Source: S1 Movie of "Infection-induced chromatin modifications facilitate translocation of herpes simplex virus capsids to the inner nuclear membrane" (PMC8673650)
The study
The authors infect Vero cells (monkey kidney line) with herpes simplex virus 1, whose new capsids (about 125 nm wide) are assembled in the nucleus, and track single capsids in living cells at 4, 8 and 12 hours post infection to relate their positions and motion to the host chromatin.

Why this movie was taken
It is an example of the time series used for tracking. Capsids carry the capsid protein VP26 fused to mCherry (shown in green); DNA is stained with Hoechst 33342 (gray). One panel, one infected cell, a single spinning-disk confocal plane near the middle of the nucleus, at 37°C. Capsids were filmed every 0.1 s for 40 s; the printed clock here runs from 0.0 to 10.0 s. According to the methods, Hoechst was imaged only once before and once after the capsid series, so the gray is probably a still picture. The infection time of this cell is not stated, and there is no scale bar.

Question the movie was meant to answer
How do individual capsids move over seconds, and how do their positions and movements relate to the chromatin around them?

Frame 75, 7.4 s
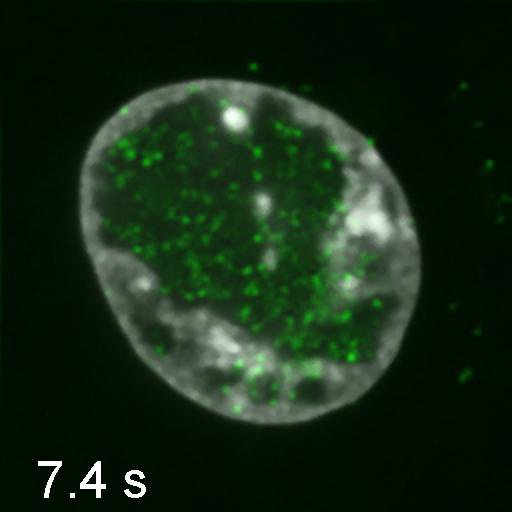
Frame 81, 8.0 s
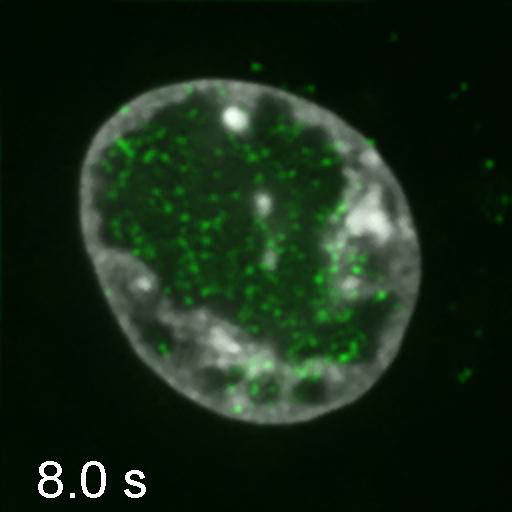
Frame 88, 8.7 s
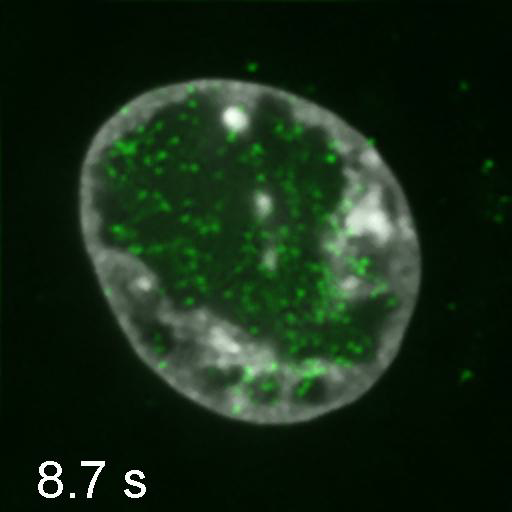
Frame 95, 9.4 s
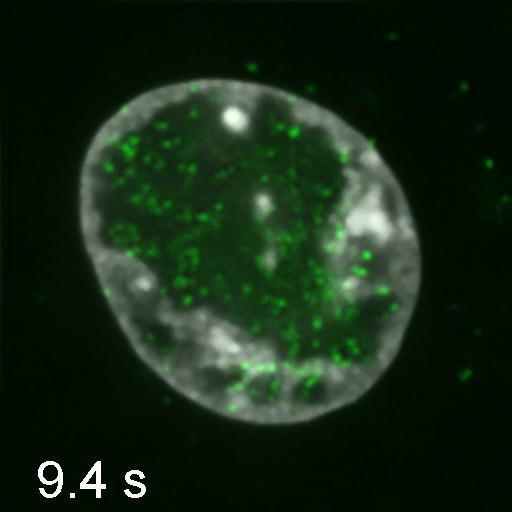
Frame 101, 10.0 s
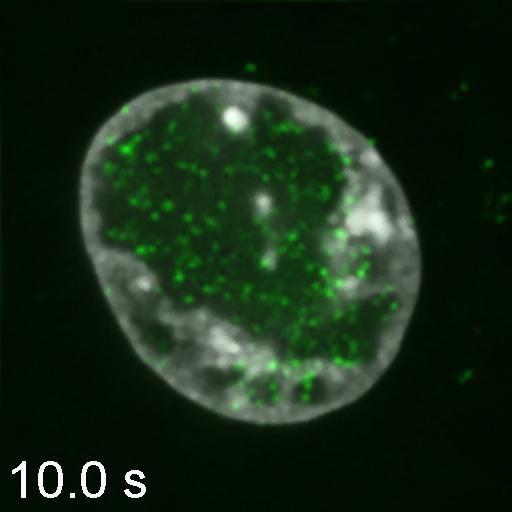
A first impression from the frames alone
A VP26 spot splits and one part comes to rest inside dense peripheral chromatin. Frames (notes 17-19): the pocket's signal brightens to 8.4-8.5 s, stretches outward and divides by 8.7 s. The outer spot lies about half as far from the nuclear edge and stays there, no closer, to 10.0 s. Inference: one of two overlapping capsids may have stepped into a gap too narrow to see and then been caged or bound. It is the closest approach to a crossing step in this movie. A second capsid rising into focus is the main alternative.

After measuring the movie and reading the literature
Two overlapping virus particles part; one enters chromatin
A bright spot at the edge of a small DNA-poor pocket is most likely two virus shells lying over each other, and when they part one appears about half a micrometre away over the surrounding host DNA and keeps drifting there for over a second, a kind of border crossing the source paper already counts.

The test that would settle this, whether the outer capsid moved within the plane, cannot be run: there is one optical plane, one movie and one event. My control for the intensity argument also came out weaker than hoped. I therefore hold the lateral-step reading at about 75%.

In the lower-left chromatin shell lies a small Hoechst-poor pocket. From frame 73 a capsid signal sits at its lower rim. In frames 77 and 79-82 it is better described as two overlapping spots than one. The two coincide in frames 83-86, giving the brightening the first reader saw, stretch outward in frame 87, and are separate in frame 88. So the bright spot probably did not split; two capsids parted.

Flux at the inner site falls from 5217±132 to 2452±640 while an empty outer site gains 2713±491, with the total unchanged. One of two similar capsids moving outward predicts this. But a scan of the movie finds a comparable matched handover at 214 of 4,705 spot-times, 12% of all partial losses. Some of those are surely real moves, yet it shows that conservation alone does not exclude an exchange through focus. The total also declines after frame 93.

Three parts of the reading do not hold. The outer capsid is not seen to come to rest: its displacement over 0.8 s (24 px2) exceeds every 14-frame window of three near-still spots and matches the free capsid in the pocket (median 22.5), and it drifts out and then back. A spot living in dense chromatin for the whole movie sometimes moves as much, so loose confinement remains possible. The site is of median chromatin density, not especially dense. And another spot lies about 6 px from the nuclear edge in 30 of 35 frames 35-69, so this is not the nearest approach.

Nor is it unique. Of 8 empty-to-chromatin crossings flagged by a rough tracker, 2 are clear by eye, 3 plausible and 3 unclear. A spot at this same site seems to make a similar excursion in frames 4-17, though its identity is insecure.

The source paper measures this class directly: tracks in chromatin, slower diffusion there, a crossing probability of about 0.06-0.075, immobile fractions, and a capsid passing the edge. It also proposes unresolved channels and trapping, and earlier papers described and modelled such channels. Whether a hidden gap lay here is untested. The finding is one example of known behaviour.

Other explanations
1. A second capsid rose into focus over chromatin while one of the two inner capsids left focus, about 20%. For: single plane; the inner spot also loses >2000 flux within 2 frames at f9 and f78; matched handovers are found at 214 of 4,705 spot-times. Against: matched amounts in the same two frames and the f87 bridge.
2. One capsid or aggregate physically splitting, about 3%. Against: two components already present before.
3. Display or compression artefact, <1%. Against: 14 consecutive frames, no repeated frames, Hoechst flicker under 1%.
4. Chromatic misregistration placing a pocket capsid over chromatin, <5% (overlaps the others). A shift scan has a broad optimum at 6 px sideways, 0 outward (r -0.450 against -0.434 unshifted).
5. 'Caged or bound' outer capsid (a reading of the aftermath): not supported, since it moves as much as the free pocket capsid and more than three near-still spots; but its MSD overlaps that of a long-term chromatin resident (16-28% of windows), so loose confinement over 1.3 s is not excluded.

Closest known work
PMC8673650 (source, opened) is nearest: same cells, virus and event class, 28 cells per time point. What is left as new is only the description of this one event.
PMC5378911 (passages read): channels at least 200 nm wide through marginalized chromatin, with capsids in them; static imaging, B cells for tomography.
PMC6832731 and PMC5473834, passages read: random-walk models in which capsids reach the envelope through interchromatin channels; simulated, not tracked.
PMC10373338 (passages read): capsids reach the inner membrane through less dense regions bracketed by heterochromatin; EM, plus live tracking at 9.5 frames/s.

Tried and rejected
Rejected: single object splitting; arrest or binding as shown fact; unusually dense site; closest approach to the envelope; repeated frames or Hoechst flicker. Weakened by my own control: flux conservation as proof of a lateral step. Limits: a check failed and a check redid it; the crossing counter misses the target event because merged spots break its track, and only 2 of its 8 hits are clear by eye, so it gives no rate.

